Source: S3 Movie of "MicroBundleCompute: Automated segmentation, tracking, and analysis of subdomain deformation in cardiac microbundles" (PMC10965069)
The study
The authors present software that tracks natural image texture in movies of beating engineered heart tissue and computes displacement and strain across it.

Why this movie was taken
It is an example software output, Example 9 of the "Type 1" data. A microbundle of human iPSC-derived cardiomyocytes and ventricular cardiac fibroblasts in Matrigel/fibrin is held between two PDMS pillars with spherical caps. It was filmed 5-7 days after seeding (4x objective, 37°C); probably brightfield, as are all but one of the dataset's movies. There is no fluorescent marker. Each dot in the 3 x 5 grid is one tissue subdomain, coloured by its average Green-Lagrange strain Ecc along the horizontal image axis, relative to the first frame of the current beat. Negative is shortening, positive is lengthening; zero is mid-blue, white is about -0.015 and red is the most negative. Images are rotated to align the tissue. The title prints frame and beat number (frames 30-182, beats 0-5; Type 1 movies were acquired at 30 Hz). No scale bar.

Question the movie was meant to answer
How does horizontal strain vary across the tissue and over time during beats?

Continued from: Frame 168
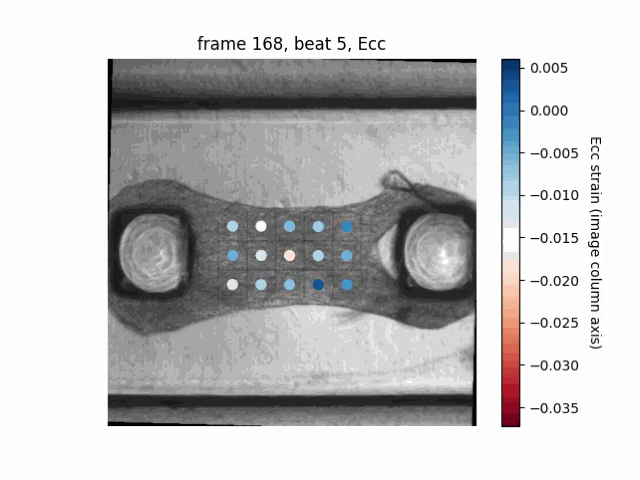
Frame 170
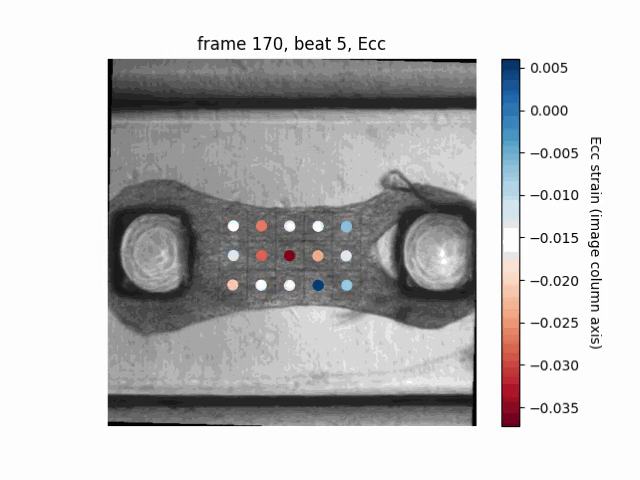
The tissue shortens rapidly, then slows as it nears the peak of its sixth contraction. The centre goes from about -0.018 to -0.032 in one frame, then only to -0.036, close to its peak in earlier beats. Cross-bridges are probably still cycling, but more slowly against the load of bent pillars and deformed matrix; both pillar caps shift slightly inward.

Regions slow at different times. The lower corner that led levels off near -0.021, and the lower gap-end corner holds at about -0.008. The midway region at the end away from the gap keeps shortening at a steady pace, through -0.009 to -0.013. It may therefore activate late as well as being weak or restrained.

The slow-relaxing middle-row subdomain rises from about half the centre's shortening to nearly two-thirds, at -0.023. Its cells may develop force slowly as well as relax slowly, though later activation could look similar.

The weak lower-row subdomain is again stretched to about +0.006, the scale's limit, as its neighbours pull.

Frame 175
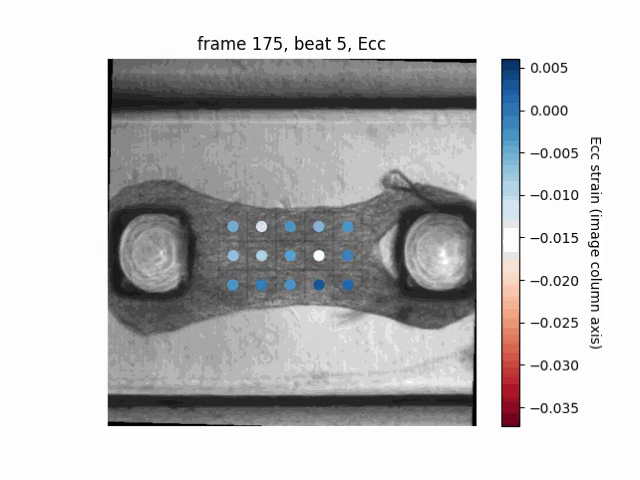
The tissue reaches its sixth peak, then relaxes most of the way. The centre stays near -0.036 at frame 171, barely changes at 172, then lengthens through -0.027 and -0.015 to -0.004, at roughly 0.35 per second. Falling calcium is probably letting cross-bridges detach while bent pillars and stretched matrix recoil, carrying both pillar caps outward.

The slow middle-row subdomain stops shortening by frame 171, together with the centre, at about -0.023. This weakens my suggestion that its cells also develop force slowly. Only its relaxation is clearly prolonged, as it still holds about -0.015, now the most shortened region.

The midway region at the end away from the gap stays near -0.013 through frame 173, when the centre is already lengthening, and at frame 175 still holds almost half of that, against about a tenth for the centre. Its relaxation therefore runs late too, though it could also keep its shortening as neighbours yield.

The lower row again lets go first, from frame 172, and the weak subdomain recoils from +0.006 to about +0.002.

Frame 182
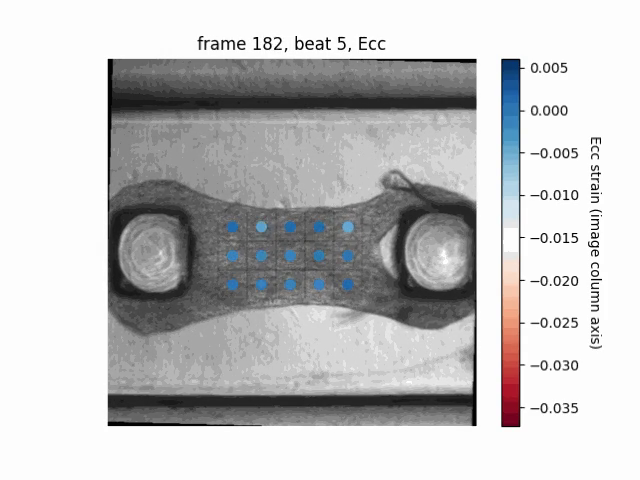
The tissue completes its sixth relaxation and rests in diastole. The slow middle-row subdomain lengthens from about -0.015 through -0.010 to -0.004 by frame 177, at roughly half the centre's fastest rate, and ends near -0.001. Its remaining cross-bridges have therefore probably detached, with no lasting contracture. The weak lower-row subdomain recoils to about zero as its neighbours relax, as passive stretch predicts.

The upper-row region across the centre and the upper gap-end corner instead hold near -0.005 from frame 178 to 182. Real shortening of this size kept from every beat would add up and visibly deform the strip, which it does not; a tracking offset that the reference resets hide now seems likelier than matrix lag, though later recovery is possible.

Across six regular beats, the same regions lead, shorten most, relax late or are stretched. Such repeatability points to fixed local differences in cell content, alignment or restraint, rather than irregular activation.

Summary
The microbundle is a strip of coupled human cardiomyocytes in a fibroblast-remodelled matrix, working against two flexible pillars. It probably shortens when calcium lets myosin pull on actin, and lengthens as calcium is cleared and the pillars and matrix recoil. No calcium or voltage was imaged, so that chain is known from other work.

In about 5 s the tissue beat six times. Contraction was first visible at frames 39, 65, 90, 116, 142 and 167, a period of about 0.85 s (70 per minute). In each beat, most subdomains began shortening within a frame or two. The centre peaked near -0.036 to -0.037 about 0.1-0.15 s after onset, and most of the strip had relaxed about 0.2 s later. It then rested for over half the cycle. Both pillar caps were drawn inward and returned every beat, the one away from the gap about twice as far, drawing the caps together by about 1% of their spacing. One region near the gap end relaxed late, while another failed to shorten and appeared slightly stretched. The pattern and the pillar bending barely changed between beats, which points to fixed local differences rather than irregular activation.

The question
The movie answers this clearly for this tissue, but not why regions differ. The centre shortens most, to about -0.037. The lower corner away from the gap starts first but reaches only about -0.021 to -0.023, and the region midway across that end -0.012 to -0.015, while the outer gap-end rows reach about -0.005 to -0.009. One lower-row subdomain near the gap lengthens to between +0.004 and +0.006.

Frames 41-43 and 168-171 show contraction, frames 98 and 150 show uneven relaxation, and frame 61 shows rest. Residuals near -0.005 (frame 182) are probably tracking offsets, since the tissue keeps the same resting shape from beat to beat. At 30 Hz the movie is too slow to map activation.

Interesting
1. The lower-row subdomain near the gap end reads as lengthening in all six beats, in step with its neighbours' shortening. It is probably a weak or passive region stretched in series, much as scar bulges in an infarcted heart. I am sure it fails to shorten, but less sure of the stretch, which is about as small as the tracking residuals, or of its cause. Staining for troponin T and vimentin, with calcium imaging, would separate few myocytes from inactive ones.

2. The middle-row subdomain beside it peaks with the centre but relaxes about two to three frames (0.06-0.09 s) late in every beat (frames 98, 150). The weak region midway across the other end also relaxes late, by one to three frames. Slow calcium removal or cross-bridge detachment is plausible, though uneven load could contribute: in rat trabeculae, faster stretch during relaxation speeds cross-bridge detachment (PMC10911597), so regions stretched less may let go later. The delay is certain, the mechanism is not. Local calcium imaging, with and without partial SERCA inhibition, would test whether calcium lingers there.

3. The lower corner away from the gap is ahead at onset, in fraction of its own peak, but does not shorten most. It could lie near the pacemaker or simply be less restrained; I am unsure. Fast voltage mapping, and pacing from each end, would show whether onset follows activation.

